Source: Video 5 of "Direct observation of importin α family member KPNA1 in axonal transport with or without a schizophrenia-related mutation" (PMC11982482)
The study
The authors culture dorsal root ganglion (DRG) neurons from newborn mice, express fluorescently tagged nuclear import factors (importins such as KPNA1) and motor proteins, and film them in living axons to ask how they behave there.

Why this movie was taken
It groups controls and a comparison for films of mCherry-KPNA1 in untreated axons (shown in another video). Three separate axons are stacked, each in greyscale. Top: mCherry alone, from an empty vector. Middle: mCherry-KPNA1 in a neuron treated with 25 µM Ciliobrevin D, an inhibitor of the motor dynein. Bottom: EGFP-DIC1, a tagged dynein intermediate chain. Confocal imaging, stated as three frames per second. Each panel has its own min:sec clock, running from 00:00 to 01:17 (top and bottom) or 01:11 (middle). Scale bars 10 µm; the middle panel is at a different magnification. The direction of the cell body is not marked.

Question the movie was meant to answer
How is each signal distributed along its axon, and does it move over about a minute, and if so how and in which directions?

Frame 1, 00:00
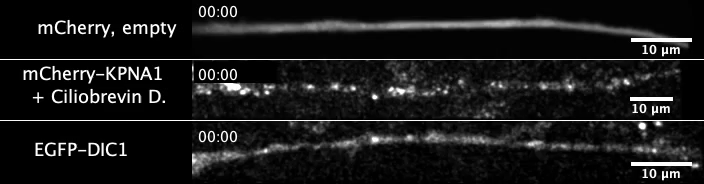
These DRG axons are long processes that depend on motor traffic along microtubules whose plus ends point away from the cell body. Kinesins carry cargo outward and dynein carries it back, while small soluble proteins also spread by diffusion. KPNA1, an importin α, normally binds nuclear localization signals and brings proteins into the nucleus. In injured sensory axons, other work shows importins coupling such cargo to dynein for the trip home. The films ask whether KPNA1's behaviour differs from that of an inert protein, whether it needs dynein's ATPase, which Ciliobrevin D blocks, and whether it resembles that of dynein itself.

At the start, mCherry alone fills its axon smoothly, as expected of a free protein that binds nothing in particular. KPNA1 in the drug-treated axon is instead gathered into bright puncta and clusters with dim stretches between them, so the fusion partner, not mCherry, probably drives the clustering, perhaps on vesicles or in protein assemblies. DIC1 lies between these patterns: a continuous, uneven signal along the shaft with a few brighter spots, consistent with a dispersed dynein pool plus local concentrations, possibly on cargo. One frame cannot tell moving puncta from stationary ones, and with the cell body unmarked, any later movement cannot be called retrograde or anterograde.

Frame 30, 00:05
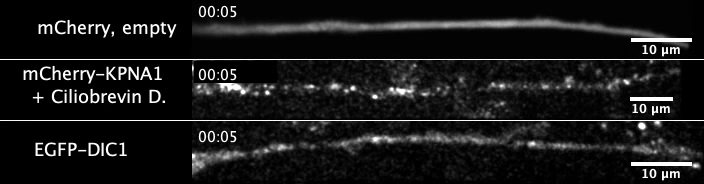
In the Ciliobrevin-treated axon, the KPNA1 puncta stay where they were: the main cluster and the smaller spots beside it keep their order and spacing for five seconds and only flicker. Fast motor cargo, at roughly 1 µm per second in other axons, would have moved about 5 µm, half a scale bar, so these puncta are not on sustained fast runs. They may be tethered, paused or held on stalled dynein. This axon alone cannot show that the drug stopped them, and in other work on sensory axons Ciliobrevin D also impaired anterograde organelle transport [PMC4491617].

DIC1, in contrast, is beginning to travel. Far along the axon from its main spot, a faint concentration leaves a bright patch and advances about 1.5 µm along the shaft, away from the main spot, at roughly half a micron per second. A second, in the narrow stretch beside the main spot, starts the same way and covers about half a micron. Directed stepping on microtubules is the likeliest cause, though whether DIC1 marks the working motor or dynein carried as cargo is unknown. The main spot holds its place, probably docked. Free mCherry stays smooth; its molecules are probably diffusing, but an even fill hides that exchange.

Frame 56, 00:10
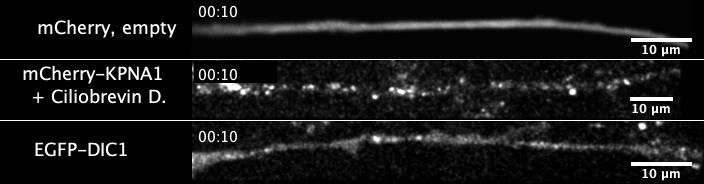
Under Ciliobrevin D, most KPNA1 puncta remain anchored for a second five-second stretch: the main cluster and its neighbours keep their order and spacing, which favours tethered or stalled structures over briefly paused cargo. One exception appears on the sparser stretch of this axon. A KPNA1 spot there brightens in place, and then a compact, much brighter particle sits about 1 µm to its side, across the axon rather than along it. No path along the axon leads to it, so it probably rose into focus or came loose nearby and is not evidence of motor transport.

DIC1 makes a clear motor-like run. The travelling concentration reaches a stationary DIC1 spot, passes it at about 8 seconds and carries on at about 1 µm per second, for over 4 µm within this interval. The stationary spot stays behind, so the two are separate: one pool on a moving carrier, the other fixed to something in the shaft. In the narrow stretch, the smaller concentration completes a shift of just over 1 µm in the same direction and then stops. The main spot does not join either movement. Free mCherry remains evenly spread.

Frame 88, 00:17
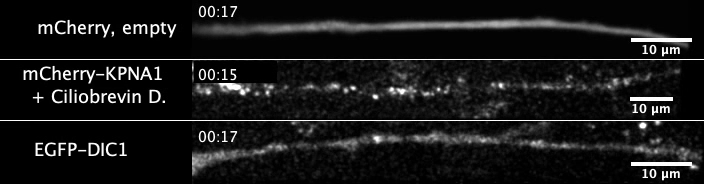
Under Ciliobrevin D, KPNA1 stays anchored for a further five seconds: the main cluster and the smaller puncta along the shaft keep their sites to within about 0.2 µm and differ only in brightness from moment to moment.

The exceptional bright particle looks unrelated to axonal traffic. It comes back up against the shaft, then appears as a dim blob about 2 µm out to the side, and it is gone within a few seconds, while the KPNA1 spot beside it stays put. It was probably drifting through the focal plane, perhaps outside the axon.

DIC1 completes its run and reverses. The traveller moves another 3 µm away from the main spot, pauses at about 15 seconds and starts back. One carrier able to move both ways would fit opposing motors taking turns, as on many axonal cargoes, or dynein alternating between being carried by kinesin and pulling for itself. Near the axon's broad end, another DIC1 concentration slides about 0.8 µm the opposite way and stops, so movement is not one-way in this axon. DIC1's main spot persists, as docked dynein would. Free mCherry is still an almost even fill.

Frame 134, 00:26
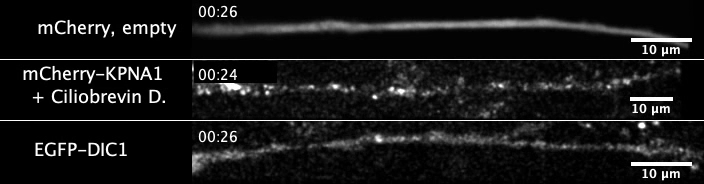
Under Ciliobrevin D, KPNA1 remains held in place. Through another nine seconds, the main cluster and the discrete puncta beside it keep their sites to within about 0.1 µm once the flicker is averaged out. At about 1 µm per second, a cargo would have covered nearly a full scale bar, and even the faster part of slow axonal transport, near 0.1 µm per second in other work [PMC4893161], would have shown as a shift. The flicker has no lasting pattern, so it is probably detection noise and not puncta leaving and returning.

DIC1 keeps changing direction. The traveller comes back about 1.5 µm toward the main spot at a third of a micron per second, then at 21 seconds turns and runs almost 4 µm outward again at about 1 µm per second before slowing. Crossing of two bodies at the turn cannot be excluded. The main DIC1 spot stays put beside this traffic, strengthening the case for dynein docked on something stationary.

Free mCherry is not perfectly still either. In the thin part of its axon, a patch only about 4% brighter than its surroundings travels about 6 µm at roughly half a micron per second. Free protein does not move as a patch, so this is probably a small local swelling filled with mCherry as an organelle passes.

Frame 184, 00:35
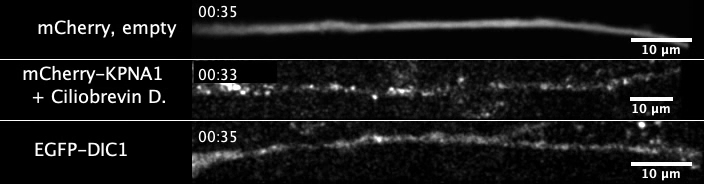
Under Ciliobrevin D, the KPNA1 puncta stay fixed in the axon. The puncta beside the main cluster keep their places to within about 0.1 µm over nine seconds, which rules out steady drift much above 0.01 µm per second. Their brightness varies independently from one moment to the next and does not show slow fading and recovery, so it gives no sign of puncta leaving focus. Whether dynein inhibition holds them there still cannot be judged from this axon alone.

DIC1 continues to move, but more slowly. The traveller reverses once more and comes back about 2.5 µm toward the main spot, quickly at first and then at only 0.2 µm per second. In the stretch on the other side of the main spot, a different concentration creeps more than a micron toward it at under 0.2 µm per second. Such creeping may be a carrier whose opposing motors nearly balance, or one dragged through crowded cytoplasm. A bright DIC1 body in a neighbouring process also advances steadily, at about 0.1 µm per second. The main spot itself barely shifts.

In the mCherry axon, the slightly brighter patch travels a further 3 to 4 µm, then stops by 30 seconds. The remainder of the fill is unchanged.

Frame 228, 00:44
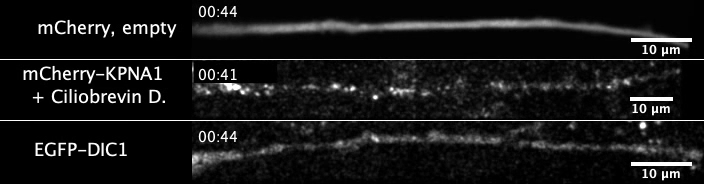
The KPNA1 puncta in the Ciliobrevin-treated axon still behave as anchored structures, keeping their sites to within about 0.1 µm over eight seconds. Steady slow transport at its faster rates is therefore unlikely for these puncta. Tethering or stalling could hold them equally well.

DIC1's main spot, steady until now, changes. Its centre slips about 0.6 µm back along the shaft between roughly 37 and 43 seconds, and it lengthens into two lobes set obliquely across the axon. Two docked groups may be separating, or the shaft may be bending slightly there; it is not a run, because the spot stops at once. The traveller farther along also turns, creeping away from the main spot at only about 0.13 µm per second, far below its earlier 1 µm per second. The smaller concentration in the narrow stretch wavers by less than half a micron. On the other side of the main spot, the creeping concentration stops after gaining roughly another half micron or more. Dynein thus spends much of its time here paused or creeping, with fast runs as the exception. Free mCherry remains evenly distributed.

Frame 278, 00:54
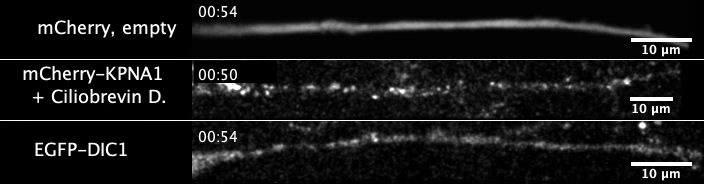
KPNA1 under Ciliobrevin D still behaves as if held on a fixed support. A bright isolated punctum and the cluster several microns further along keep their separation to within about 0.1 µm over nine seconds, although the cluster's parts flicker. That argues against steady drift faster than about 0.01 µm per second. In other axons, though, much slow transport is brief fast runs between long pauses, so these puncta could still be paused cargo.

DIC1's main spot stays in two lobes just under 1 µm apart, mostly across the axon, perhaps two neighbouring docked groups or a fold in the shaft. Next to it, the concentration in the narrow stretch makes a short directed hop: about 1.3 µm away from the main spot within three seconds, from 46 to 49 seconds, followed at once by a slower slide back. The traveller farther along creeps more than another micron outward. Hops, creeping and docking within one axon suggest dynein on several kinds of carrier, or one kind that attaches to microtubules only intermittently. Free mCherry is unchanged.

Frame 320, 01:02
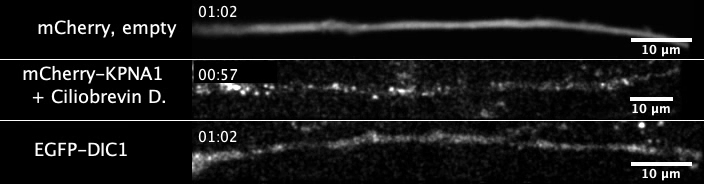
Under Ciliobrevin D, KPNA1 stays held at the same sites for another seven seconds, with the puncta beside the main cluster in place to within about 0.1 µm. Single specks flash beside the shaft for one moment each, with no path to or from the axon, so they are not evidence of cargo leaving.

DIC1's traveller takes up another motor-like run. After a brief step back it moves about 2.5 µm away from the main spot in four seconds, at 0.6 µm per second, and joins a broad bright patch farther along, where it can no longer be followed. It may have stopped there, perhaps at a swelling, or only be hidden by the patch's own dynein. In the narrow stretch, the other concentration keeps sliding the opposite way, toward the main spot, at about 0.13 µm per second, so two DIC1 carriers in one axon move in opposite directions at once. The double-lobed spot persists.

A very bright DIC1 body about 4 µm off the shaft stays still, while a second one beside the axon keeps creeping at about 0.1 µm per second. Both are probably in another process. Free mCherry is unchanged.

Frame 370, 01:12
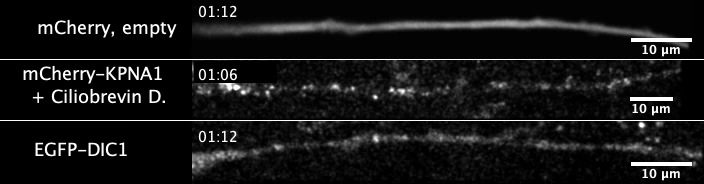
Under Ciliobrevin D, KPNA1 remains on the same fixed sites for another nine seconds, with the puncta beside the main cluster still within about 0.1 µm of their places. They dim and brighten out of step, but with no carry-over from one moment to the next, which is how detection noise behaves; slower exchange of KPNA1 at these sites would leave a lasting trace.

DIC1 in the narrow stretch finishes its slide toward the main spot at about 66 seconds, roughly 2 µm from where it set out some 15 seconds earlier, then pauses and turns outward. As it left the far end of the narrow stretch, the gap there became dimmer, so that gap reflects where this one carrier sits and not a loss of dynein from the shaft. Farther along, a faint DIC1 concentration appears to come back toward the main spot by about 4 µm at half a micron per second; it may be the earlier traveller, but its identity was lost in the broad patch. The main spot stays in place.

Dynein thus moves in both directions in an axon not listed as drug-treated, while KPNA1 under the inhibitor does not. That contrast fits a dynein-dependent arrest, but the axons and proteins differ, so it needs the untreated KPNA1 axon. Free mCherry is unchanged.

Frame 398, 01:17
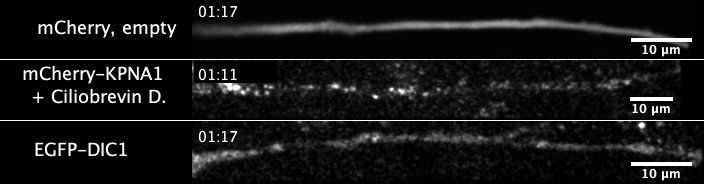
KPNA1 in the Ciliobrevin-treated axon ends the film still on its fixed sites. Across the whole recording the measured puncta have moved less than about 0.1 µm, so their average drift over just over a minute is below about 0.002 µm per second, slower than the 0.01 to 0.1 µm per second reported for slow transport of cytosolic proteins [PMC4893161]. These KPNA1 structures are tethered, stalled or in very long pauses. Dim soluble or fast-moving counterparts, if any, could go unseen.

DIC1 is still on the move at the end. The concentration in the narrow stretch heads back outward by nearly a micron at a little over 0.1 µm per second, its latest reversal. The main spot remains where it was and is dimmer, in step with a gradual fading of the whole shaft that bleaching would explain. Dynein therefore appears as a dispersed pool, a few docked groups and a few carriers that run, creep and reverse.

Free mCherry remains smooth, so fluorophore alone does not produce KPNA1's puncta. Whether dynein normally moves KPNA1, and which way, cannot be decided from these three axons.

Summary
Sensory axons supply distant sites by motor traffic along microtubules, with kinesin carrying cargo outward and dynein carrying it home, while small soluble proteins also diffuse. Free mCherry behaved as an unbound protein, filling its axon almost evenly from 00:00 to 01:17. The one exception was a patch about 4% brighter than its surroundings, which travelled nearly 10 µm along the thin part between about 00:14 and 00:30, probably a swelling around a passing organelle.

KPNA1 in the Ciliobrevin-treated axon was instead concentrated in puncta and clusters, and it was arrested. The measured puncta stayed within about 0.1 µm of their sites through that panel's 71 seconds. Their flicker was no more than detection noise, and a gradual fading of the puncta and clusters fits bleaching. They were tethered, stalled or in very long pauses. One bright particle, seen at about 00:09 to 00:13 on the KPNA1 clock, moved beside the axon rather than along it and was probably unrelated to transport.

DIC1 formed a continuous, uneven distribution in which most signal stayed put, including a main spot that was probably docked, while a few concentrations travelled. One ran about 7 µm away from the main spot at up to 1 µm per second between 00:08 and 00:15, then reversed several times. Another, in the narrow stretch, moved back and forth over about 2.5 µm.

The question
Free mCherry is smooth, KPNA1 under Ciliobrevin D is punctate, and DIC1 is extended but uneven; the 00:00 frame already shows this. Over about a minute, KPNA1 does not move: compare 00:00, 00:15, 00:33, 00:57 and 01:11 on its clock. DIC1 moves in both directions: its traveller goes outward from 00:05 through 00:10 to about 00:15, back by 00:21, out again by 00:25, back by 00:35 and out once more by 01:00, at 0.1 to 1 µm per second. The DIC1 concentration in the narrow stretch slides toward the main spot between 00:50 and 01:06 and then returns. mCherry shows no bulk shift. These directions are relative to the main spot; none can be called anterograde or retrograde, because the cell body is unmarked. In the study's film of an untreated axon, KPNA1 puncta wander by several microns in both directions within a minute, so the stillness here fits an effect of the drug, though only single axons are compared.

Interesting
First, DIC1 concentrations ran, crept and reversed. Opposing motors on one carrier may take turns, or dynein may alternate between working and being carried by kinesin; in other axons, kinesin-1 carries dynein outward [PMC4893161]. I am confident of the reversals, less so that every segment belongs to one carrier. Labelling DIC1 with a kinesin or cargo marker in axons of known polarity would test it.

Second, KPNA1 stopped altogether, not only in one direction. Ciliobrevin D impairs transport of organelles both ways in sensory axons [PMC4491617], so KPNA1 may depend on dynein directly, or the axon's traffic may have failed generally. I am confident of the arrest, not of its cause. A vehicle control, drug washout and mitochondria filmed in the same axon would separate these.

Third, the moving mCherry patch suggests that a soluble fill can report passing organelles through local swelling. mCherry held inside an organelle is an alternative. I am fairly confident that it moved and unsure what it was; mCherry filmed with a lysosome or mitochondrial dye would tell.

